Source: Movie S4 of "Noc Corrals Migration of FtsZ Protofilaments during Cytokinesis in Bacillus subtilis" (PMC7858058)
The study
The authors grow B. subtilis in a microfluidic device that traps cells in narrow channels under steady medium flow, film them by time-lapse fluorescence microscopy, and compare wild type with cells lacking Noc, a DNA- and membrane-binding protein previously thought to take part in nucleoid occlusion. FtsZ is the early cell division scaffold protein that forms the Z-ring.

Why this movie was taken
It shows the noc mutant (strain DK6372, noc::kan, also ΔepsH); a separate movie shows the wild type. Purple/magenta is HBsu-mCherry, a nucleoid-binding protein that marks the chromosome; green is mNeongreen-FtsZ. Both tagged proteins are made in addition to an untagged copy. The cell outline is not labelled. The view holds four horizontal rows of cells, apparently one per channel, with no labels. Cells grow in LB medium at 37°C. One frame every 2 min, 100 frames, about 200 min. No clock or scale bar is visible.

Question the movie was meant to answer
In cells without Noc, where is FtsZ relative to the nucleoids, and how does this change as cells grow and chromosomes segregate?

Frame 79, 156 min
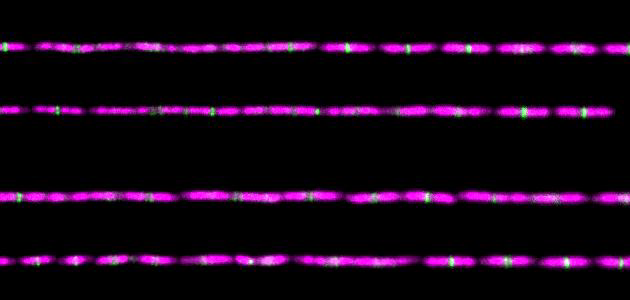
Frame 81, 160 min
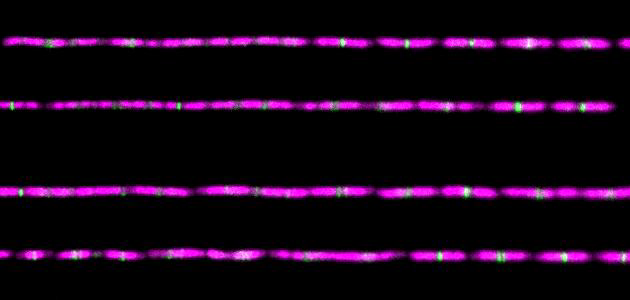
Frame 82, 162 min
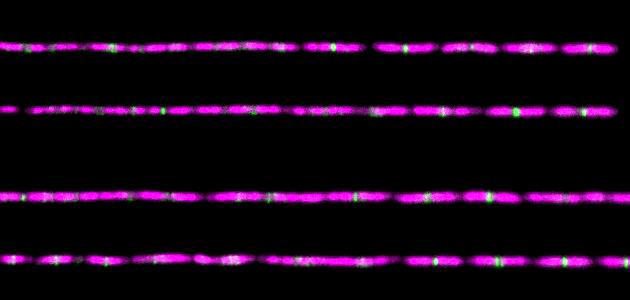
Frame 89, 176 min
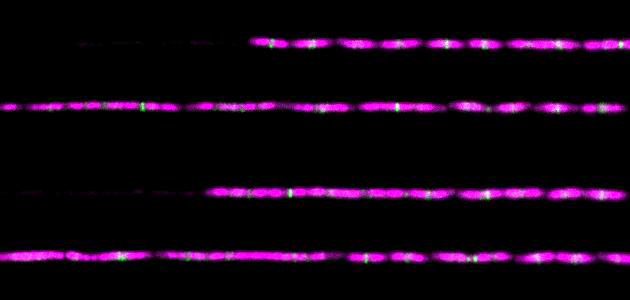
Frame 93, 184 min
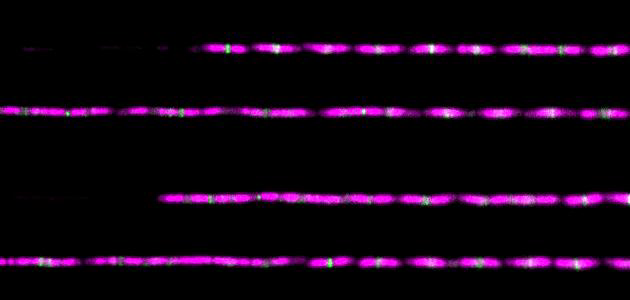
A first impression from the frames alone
Two separate channels lose a long stretch of cells within minutes of each other, each stopping sharply at an HBsu gap. Seen: at 164 min the first channel's upstream stretch still has lobed HBsu and weak FtsZ. At 168 min it is thinned, pulled back and evenly labelled, and by 174 min only faint traces remain. The third channel's upstream stretch is intact at 168 min and nearly gone at 174 min. In both, the cell just beyond the gap survives and keeps dividing. The second and fourth channels also held long, weakly ringed stretches at that time and did not die, so length alone does not predict death. Inference: two independent deaths this close together suggest a shared trigger (light dose, a medium or pressure pulse, prophage or autolysin release) acting on cells already weakened by stalled division. Chance cannot be excluded with two events.

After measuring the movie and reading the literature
Two very long bacterial cells burst minutes apart
In a film of Bacillus subtilis lacking Noc, long stretches in two of four channels shrank and emptied in place about 2 minutes apart, while the touching cells and the other two channels carried on; the film shows no shared trigger and cannot test for one.

The cause of these deaths could not be tested here: there is no permeability dye, no pressure or light log and no prophage-cured strain. What is seen is that long stretches of noc-mutant B. subtilis are lost in place in 2 of 4 channels, starting 2 minutes apart.

In channel 1, between 166 and 168 min, the stretch pulls back about 50 px, narrows, loses its lobed chromosome pattern and its FtsZ bands become diffuse; by 172 min about 1% of the HBsu signal is left. Channel 3 pulls back at 170 min and is nearly gone by 174 min. Shortening, thinning, then emptying is what turgor loss and membrane failure should look like (inference). Wash-out looks different: cells leave with rings and width intact.

A shared trigger is neither shown nor excluded. The other 2 channels show no change in brightness, width or movement, and 2 of 2 touching cells survive, which argues against a diffusing lysin. Two independent onsets fall within one frame 3-10% of the time, depending on the period at risk, and the pair was picked because it was close. Single cells also vanish in place in wild-type S3 and noc S6, so lysis is not special to noc; paired long losses were seen in 0 of 5 other movies.

Length does not decide it. By eye the dying channel 1 stretch was about 297 px, but it holds an intermediate notch and the automatic measure gives 109-223 px in the last frames before lysis. Channel 3 had carried spans of 391-483 px earlier, and noc movie S2 spans near 400 px, without lysis in view (cytoplasmic label and another threshold in S2).

The first reader missed a mechanical context in channel 3. From about frame 56 the upstream stretch stopped leaving on the left while still growing, and the column was driven right at 15 px per frame or more at midchannel. In the step of lysis this fell to about zero, and the column's left end then moved left. The stretch was a plug, and its loss freed the channel. Whether jamming helped kill it is untested: a similarly reversed channel in S2 shows no lysis, and channel 1 had no clear jam.

The paper's text and Figs 1, 2 and 5 do not show cell loss. Spontaneous lysis of a few B. subtilis cells is known (PMC5589764). This is a real but ordinary event. Lysis times across all filmed fields, aligned to valve and light logs, would settle the timing.

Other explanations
1. Shared pulse (pressure, medium, light): about 10%. For: 2-min spacing; pneumatic valves and repeated illumination exist. Against: no shift in 2 of 2 other channels, touching cells unaffected.
2. Lysin or phage released from one channel's cell acting on the other's: about 5%. For: B. subtilis endolysin affects neighbours (PMC5589764). Against: 2 of 2 touching cells survive; SPbeta takes 90 min (abstract). Independent prophage induction in each cell remains inside 'sporadic' and was not tested.
3. Exit jamming contributes to death: about 20% for at least one of the two. For: channel 3 was plugged from about frame 56 and then lysed. Against: channel 1's pause (gap at 310, 300, 298, 298 over frames 81-84) is no larger than its swings at frames 56-60; S2 channel 3 shows a similar reversal from about frame 16 to 77 without lysis in view. So 1 of 2 plugged channels lysed, and 1 of 2 lysed stretches was clearly plugged.
4. Wash-out: below 3%; leaving cells in S1, S2 and S5 keep rings and width.
5. Focus, bleaching or display artefact: about 1%.

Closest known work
Nearest opened: PMC5589764 (passages read), B. subtilis prophage endolysin makes ghost cells; 2.45% of wild-type cells in LB had the PBSX lysis promoter on. Same: spontaneous loss of contents in a minority. Differs: not noc, not channels, neighbours affected there and not here. Left as new: only the setting, two long noc-mutant stretches in channels, one of which had been plugging its channel.
PMC7078482 (passages read): same laboratories and device, minD; no lysis in the passages returned.
PMC13599486 (passages read): same laboratories, membrane label; no lysis in the passages returned.
Search abstracts only: PMC8270828 (SPbeta, 90 min); PMC6168285 (S. aureus GpsB depletion arrests division and leads to lysis); PMC8372035 (single-cell lysis under beta-lactams).

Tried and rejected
Global pulse: midchannel speed of channels 2 and 4 unchanged. Jam before lysis in channel 1: suggested by gap tracking, not borne out by the whole-column residual. Near-edge velocity correlation aliased, discarded. Midchannel speed search hit its limit at 15.5 px/frame in channel 3, so that value is a lower bound. Newly-dark detector finds both events but also flags wash-out and jitter. Longest-span measure depends on threshold and marker and disagrees with the by-eye length in channel 1.

